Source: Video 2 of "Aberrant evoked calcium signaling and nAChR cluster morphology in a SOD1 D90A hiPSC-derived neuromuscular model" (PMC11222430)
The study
The authors turn human induced pluripotent stem cells, from control lines or a line carrying the ALS-linked SOD1 D90A mutation, into skeletal myotubes, and compare their differentiation, acetylcholine receptor clusters and calcium signals.

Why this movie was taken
It is one of four calcium recordings (control or mutant, with or without pre-treatment with the nicotinic receptor blocker α-bungarotoxin). This one shows SOD1 D90A myotubes after 4 days of differentiation, without the blocker. Cells are loaded with Fluo4 (greyscale, brighter when cytoplasmic calcium rises). Confocal imaging, single panel, one frame every 2 s, 70 frames. By the methods, plain medium is added after 30 s as a fluid-addition control and acetylcholine (ACh, final 500 nM) after 1 min; on-screen labels mark additions. Scale bar 100 µm.

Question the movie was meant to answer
Does Fluo4 signal in these myotubes change when medium or acetylcholine is added, and if so when, where and for how long?

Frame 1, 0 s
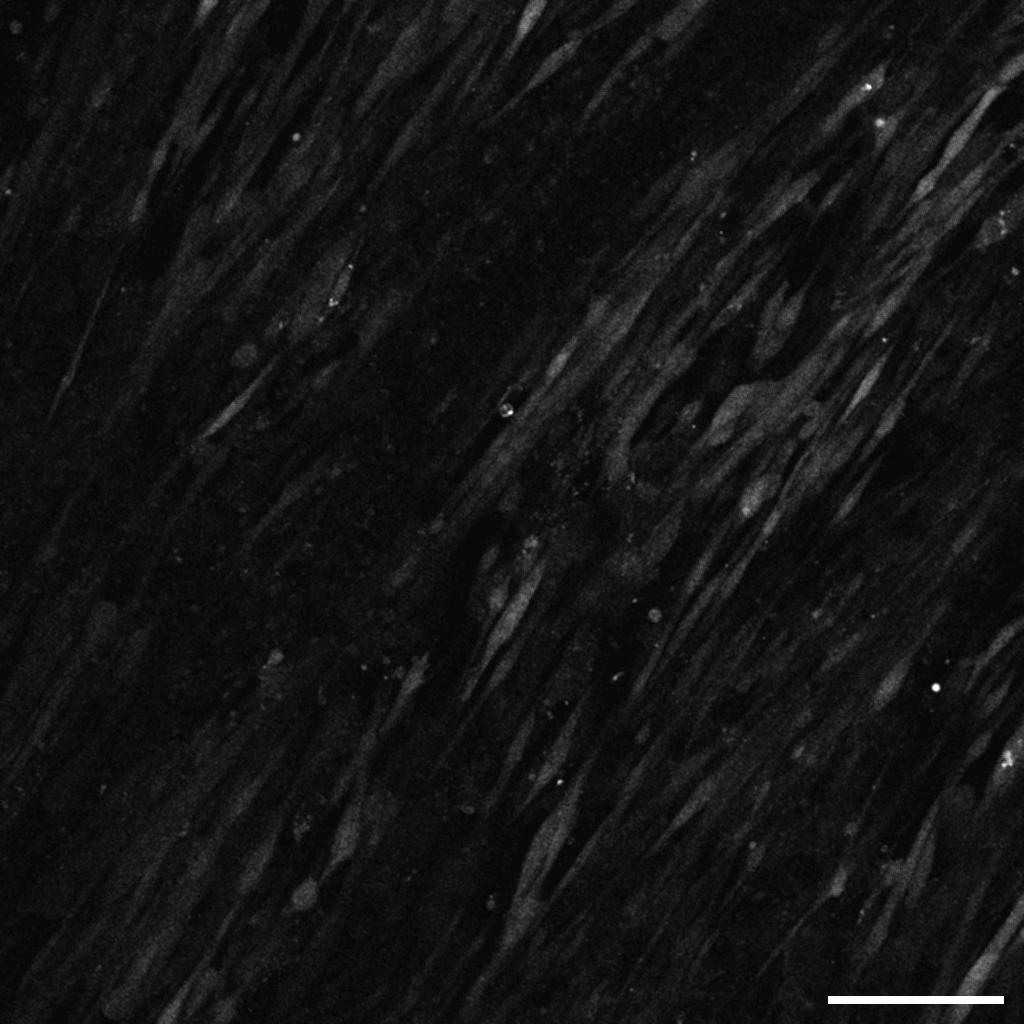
These iPSC-derived muscle cells, SOD1 D90A by the movie's description, have lined up into a parallel sheet, with long, thin myotubes running among shorter spindle-shaped cells that are probably still unfused myoblasts or young myotubes. In skeletal muscle, acetylcholine opens nicotinic receptors, which are cation channels, and the inflow of sodium (with a little calcium) depolarises the membrane. Voltage-sensing Cav1.1 channels then trigger ryanodine receptors to release calcium from the sarcoplasmic reticulum, and SERCA pumps take it back up. After only four days of differentiation this machinery is probably immature, with receptors possibly spread along the cell instead of gathered at a nerve contact. The experiment asks whether the receptors can still drive a cytoplasmic calcium rise, with plain medium added first to separate a true ACh response from a mechanical one.

For now the cells look at rest: Fluo4 is dim and fairly even along most cell bodies, with no cell standing out as strongly active. Some spindle cells are moderately brighter than their neighbours, but a single frame cannot separate higher resting calcium from more dye or a thicker cell. The few small, round, very bright bodies are probably dying cells or dye trapped in vesicles. This frame is the baseline for each cell.

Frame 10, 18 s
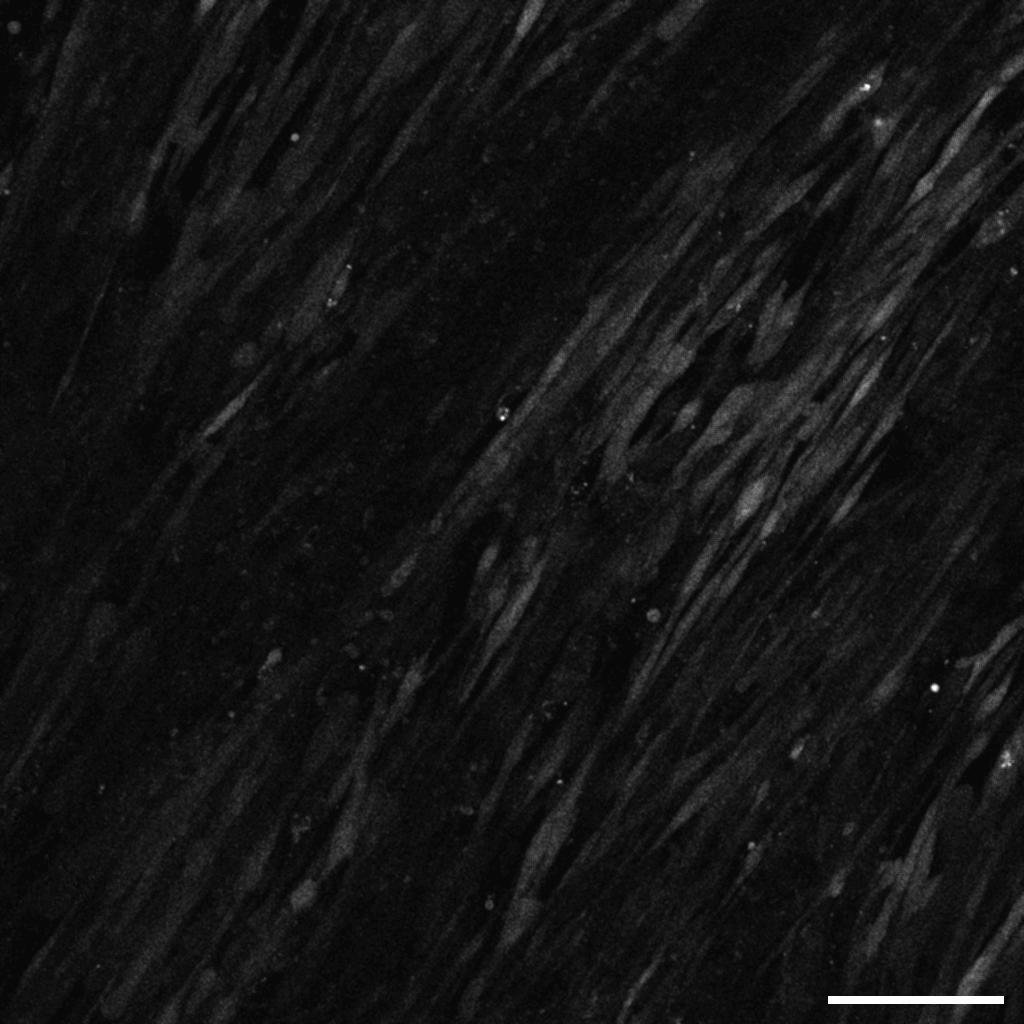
Before anything has been added, the muscle sheet stays mostly at rest, with Fluo4 low in nearly all cells, so there is no coordinated calcium rise across the culture. A scattered minority of single cells, however, is already active. One spindle cell just below the central group doubles its signal through body and processes at 4–6 s and is back near its starting level by 8 s. Another, at the lower edge of the group, dims, flickers and is bright again by 16–18 s. A small cell at the lower right brightens at about 6 s, a cell near it brightens at 14 s and stays up, and a thin fibre at the bottom of the sheet lights along its length at 18 s.

These are probably spontaneous calcium transients confined to single cells. Immature muscle cells are known to produce such events, through store release or calcium entry, without nerve input; which source acts here cannot be told. The field slips sideways by less than a micrometre at about 4 s and then holds still, so a shift cannot explain one cell doubling beside steady neighbours. Any later response to medium or ACh has to exceed this uneven activity.

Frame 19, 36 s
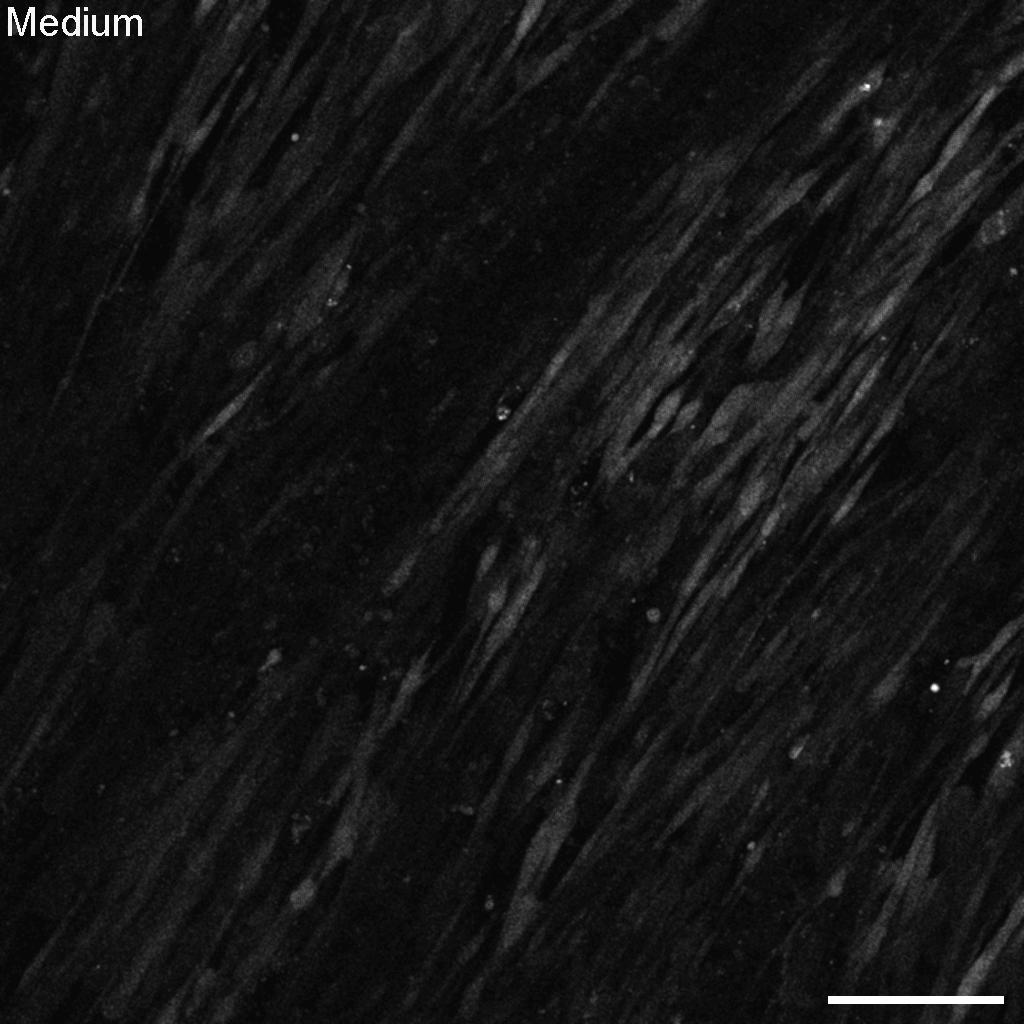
The muscle sheet shows no coordinated calcium response to plain medium: with the label on from 28 s, Fluo4 stays near baseline in nearly all cells through 36 s. Fluid movement alone therefore does not seem to trigger widespread calcium entry or store release here, as stretch-activated channels or ATP released by disturbed cells might.

Single cells keep firing, however. The short spindle cell just below the central group that fired at 4 s fires again at 24 s, before the label, and a third time at 34 s, each time fading within about 2–4 s. It therefore behaves like a repetitive, irregular calcium oscillator, probably by releasing and refilling its own stores. Its close neighbour brightens at 32 s without firing with it, and a slender cell inside the group triples its signal at 36 s, when a cell and a thin process at the upper left are brighter too. Because the same kind of events came before the medium, the later ones are probably the same spontaneous activity. A small mechanical contribution in individual cells cannot be excluded, but the scattered timing argues against one shared trigger.

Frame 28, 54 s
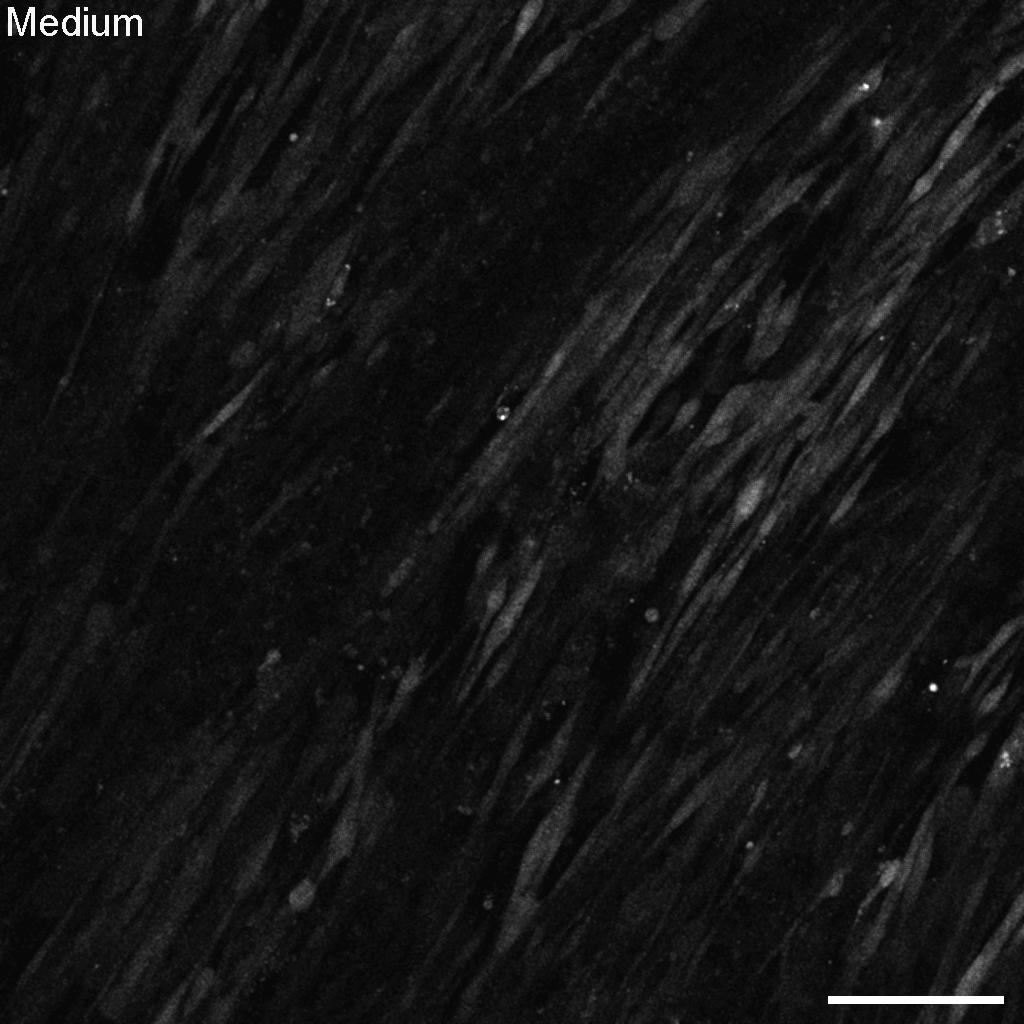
The sheet still gives no shared response to medium, but one short spindle cell at the lower edge of the central group fires the strongest calcium transient so far. Its Fluo4 signal more than doubles along the whole cell between 38 and 40 s, drops sharply by 42 s, then fluctuates somewhat above its 36 s level through 54 s. Such a fast rise probably reflects release from internal stores, with SERCA and plasma membrane pumps clearing most of it. The lingering phase could be continued calcium entry or slow clearance. Cells touching it do not light up, so the signal does not visibly spread through gap junctions or a released messenger.

The repetitive cell just below the group fires a fourth time at 46 s, 12 s after its last event. Its earlier gaps were about 20 and 10 s, so the added medium has neither started nor stopped its activity. The slender cell that was bright at 36 s has dimmed by 38–40 s, a cell high in the right-hand bundle fires at 48 s, and a small cell at the lower right brightens from 50 s and is still bright at 54 s. One cell at a time, this fits ongoing spontaneous activity better than a mechanical response, although a delayed effect on single cells remains possible. Most cells enter the ACh step near baseline.

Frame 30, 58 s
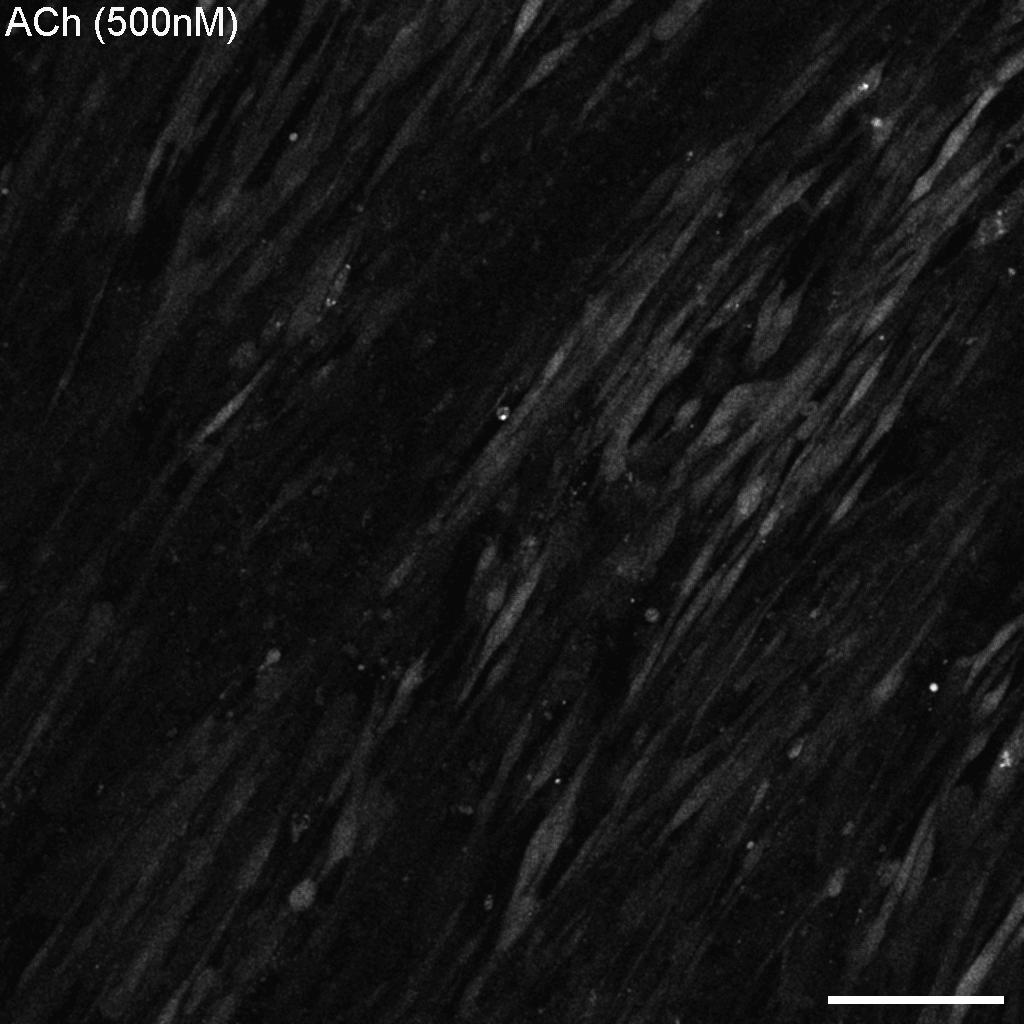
The muscle sheet has not yet answered acetylcholine: in the first frame carrying the ACh label, Fluo4 stays near baseline in the long myotubes and in most spindle cells. Nicotinic receptors open within milliseconds of binding, so a lag of seconds would mostly reflect the drug mixing and diffusing to the cells. This frame may even precede its arrival, so it says nothing yet about whether the receptors work.

The visible changes are falls in single cells. The small cell at the lower right, bright since 50 s, still holds most of its signal at 56 s and has dimmed sharply by 58 s. A plump spindle cell in the right-hand bundle, bright at 54–56 s, also dims. Pumps returning calcium to the stores or out of the cell probably end these transients, as in the earlier spontaneous events. The field slipped sideways by under a micrometre at 54 s, but steady neighbours show that this does not explain the falls.

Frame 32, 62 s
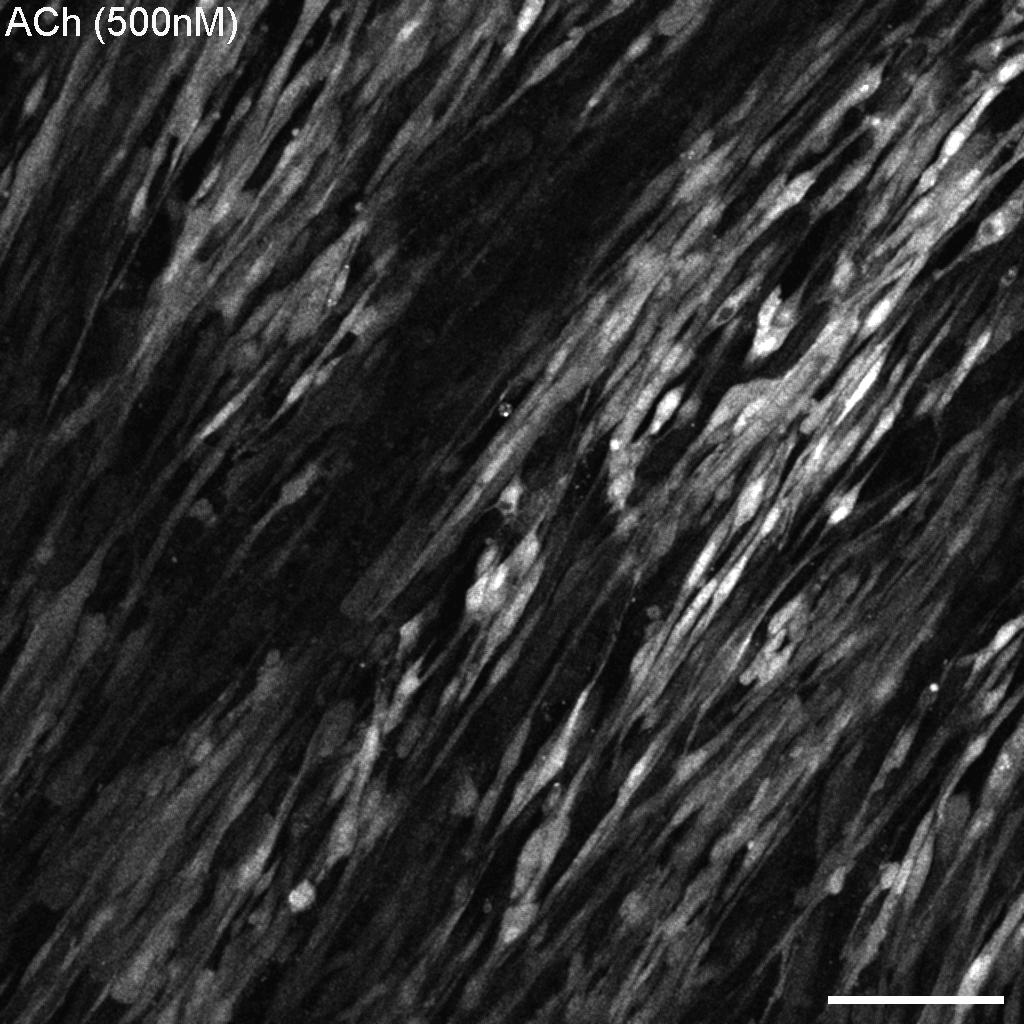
The muscle sheet now answers acetylcholine with a near-synchronous calcium rise. At 60 s Fluo4 climbs in cells across the lower half while the upper cells stay near baseline, and by 62 s long myotubes and short spindle cells alike are bright along their lengths, at more than twice their resting signal across most of the sheet. Plain medium produced nothing comparable, so ACh is the likely trigger, and the quiet 58 s frame probably preceded its arrival. A focus shift could not brighten this many cells so much.

Nicotinic receptors probably depolarise many cells, with store release and some direct entry supplying the calcium. They need not act alone: the companion recording of toxin-treated mutant myotubes also rises together after ACh, so either the block there was incomplete or a toxin-resistant route contributes. Muscarinic receptors are found in vertebrate skeletal muscle and some types act through IP3 and store release (PMC10790362). The strongest rises are in short cells and thin fibres of the central and right-hand bundles, perhaps reflecting differences in receptors, stores or dye loading. The boundary between lit and unlit cells at 60 s runs straight across the sheet, cutting through cells whatever their direction. The scan therefore most likely caught a sheet-wide rise partway down the frame, with its steep part taking well under a second; it is not evidence of cell-to-cell spread.

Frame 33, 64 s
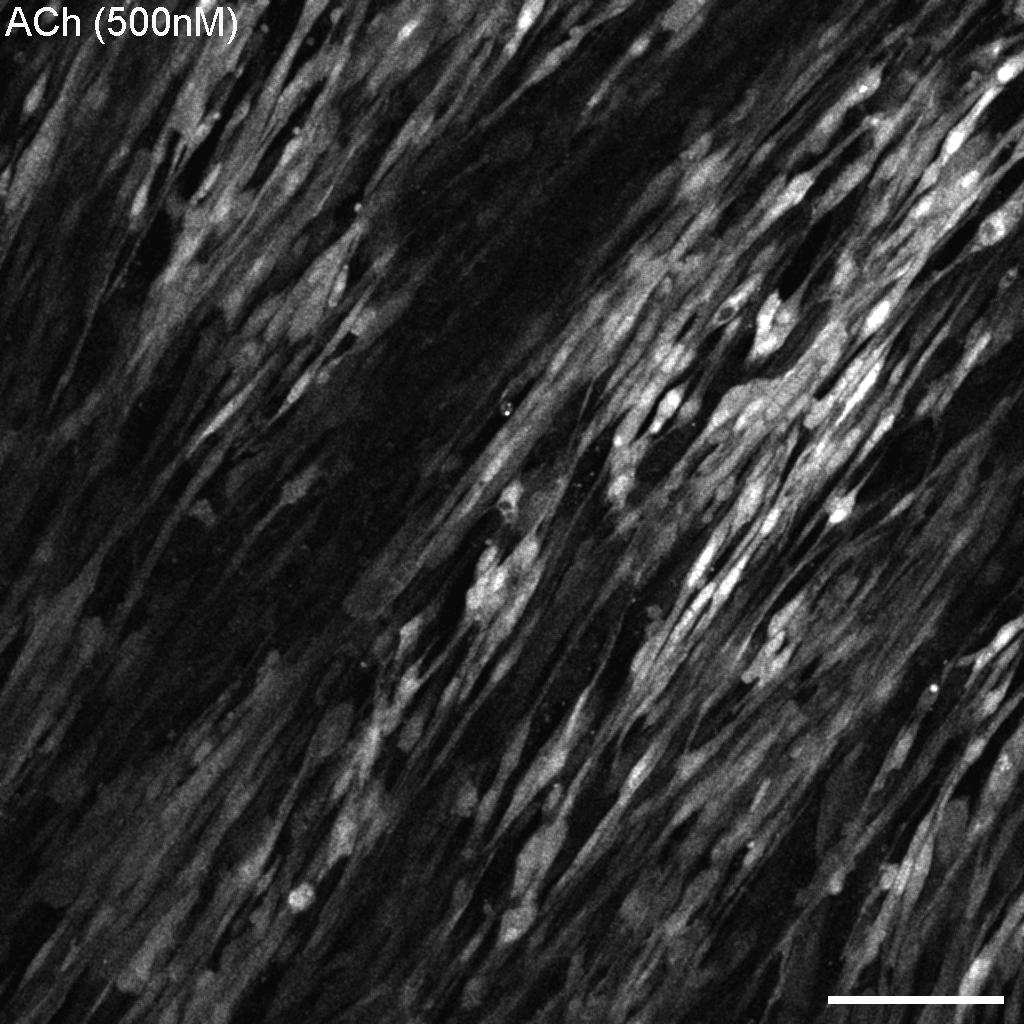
The muscle sheet holds its calcium response at the peak: the steep rise was essentially over by 62 s, and two seconds later Fluo4 is still high in the long myotubes and short cells of the central and right-hand bundles. Entry and store release are therefore probably roughly matched by SERCA and plasma membrane pumps. ACh remains in the dish, so receptors can keep being activated until they desensitise, but slow clearance from immature stores would look similar.

The first hints of decline are patchy. A small spindle cell left of centre dims, as do some cells in the lower half, which was caught rising first, while the right-hand bundle still edges up. Within the broad fibre there, oval spots now stand out, possibly nuclei that calcium has entered through their pores, or overlying cells. Parts of some fibres also start to slide along their own length: the curved fibre beside the broad one moves about 2 µm toward the upper right, while much of the field stays in place. The raised calcium has therefore probably begun to activate myosin, so at least some cells may already have working contractile machinery, although passive pulling by a neighbour would look similar.

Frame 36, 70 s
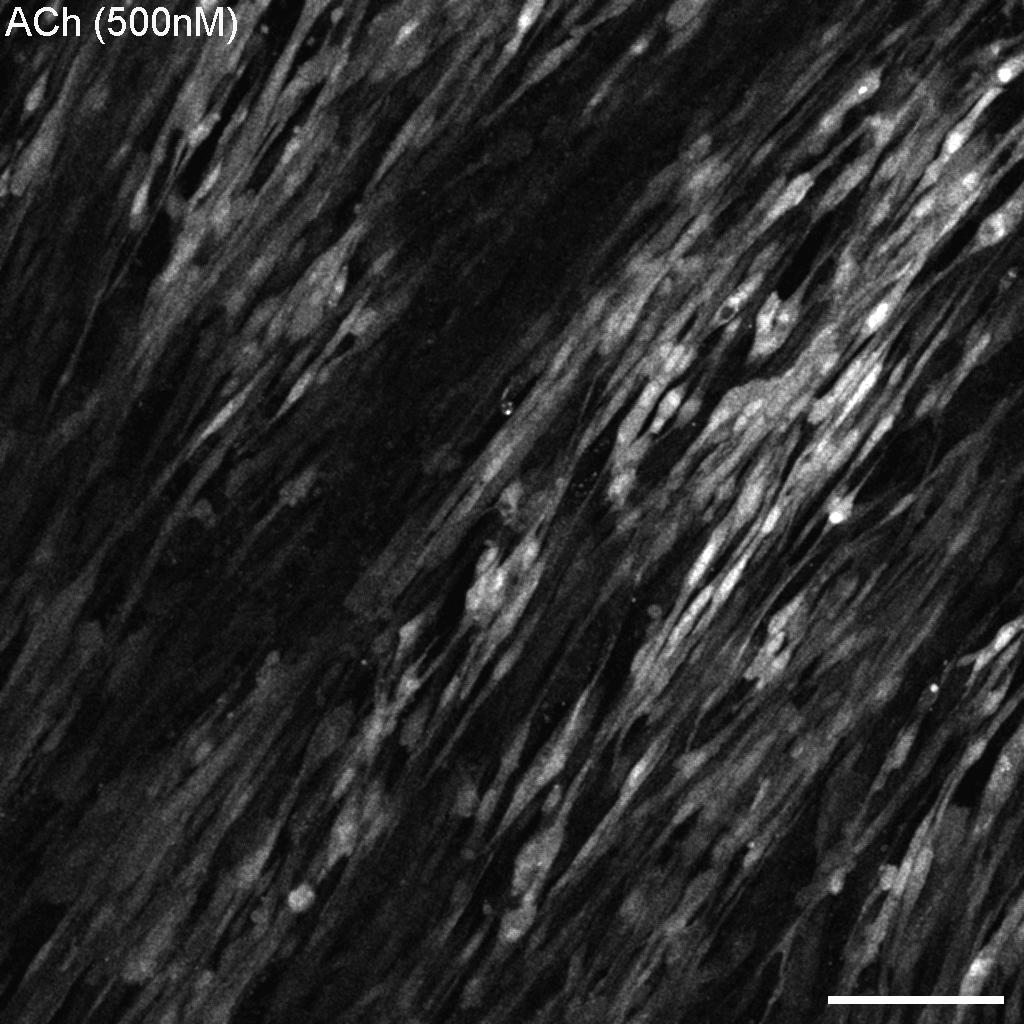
The muscle sheet is now slowly clearing its ACh-evoked calcium. Fluo4 loses nearly a fifth of its rise over these six seconds, far more slowly than it climbed, and the right-hand bundle, which had held its level at 64 s, now dims too. Since nearly all cells decline gradually together, calcium removal by SERCA and plasma membrane pumps probably now exceeds a shrinking supply, as nicotinic receptors desensitise or stores run down. The movie cannot separate these causes, and mild bleaching could add a little. A small cell just above the central group and a lobed cell in the right-hand bundle dim more than their neighbours, while many thin fibres stay bright, so supply or pumping probably varies between cells.

The calcium rise also moves the sheet mechanically. The curved fibre beside the broad one has slid about 4 µm along its length by 66 s and then stays displaced, while other stretches shift by 1–2 µm, some the opposite way, and the field as a whole does not move. Movement along the fibre axis in opposite directions, absent in plain medium, fits a weak sustained contraction with some cells shortening and others being pulled. It is not a brief twitch, because the cells do not spring back as they stop moving.

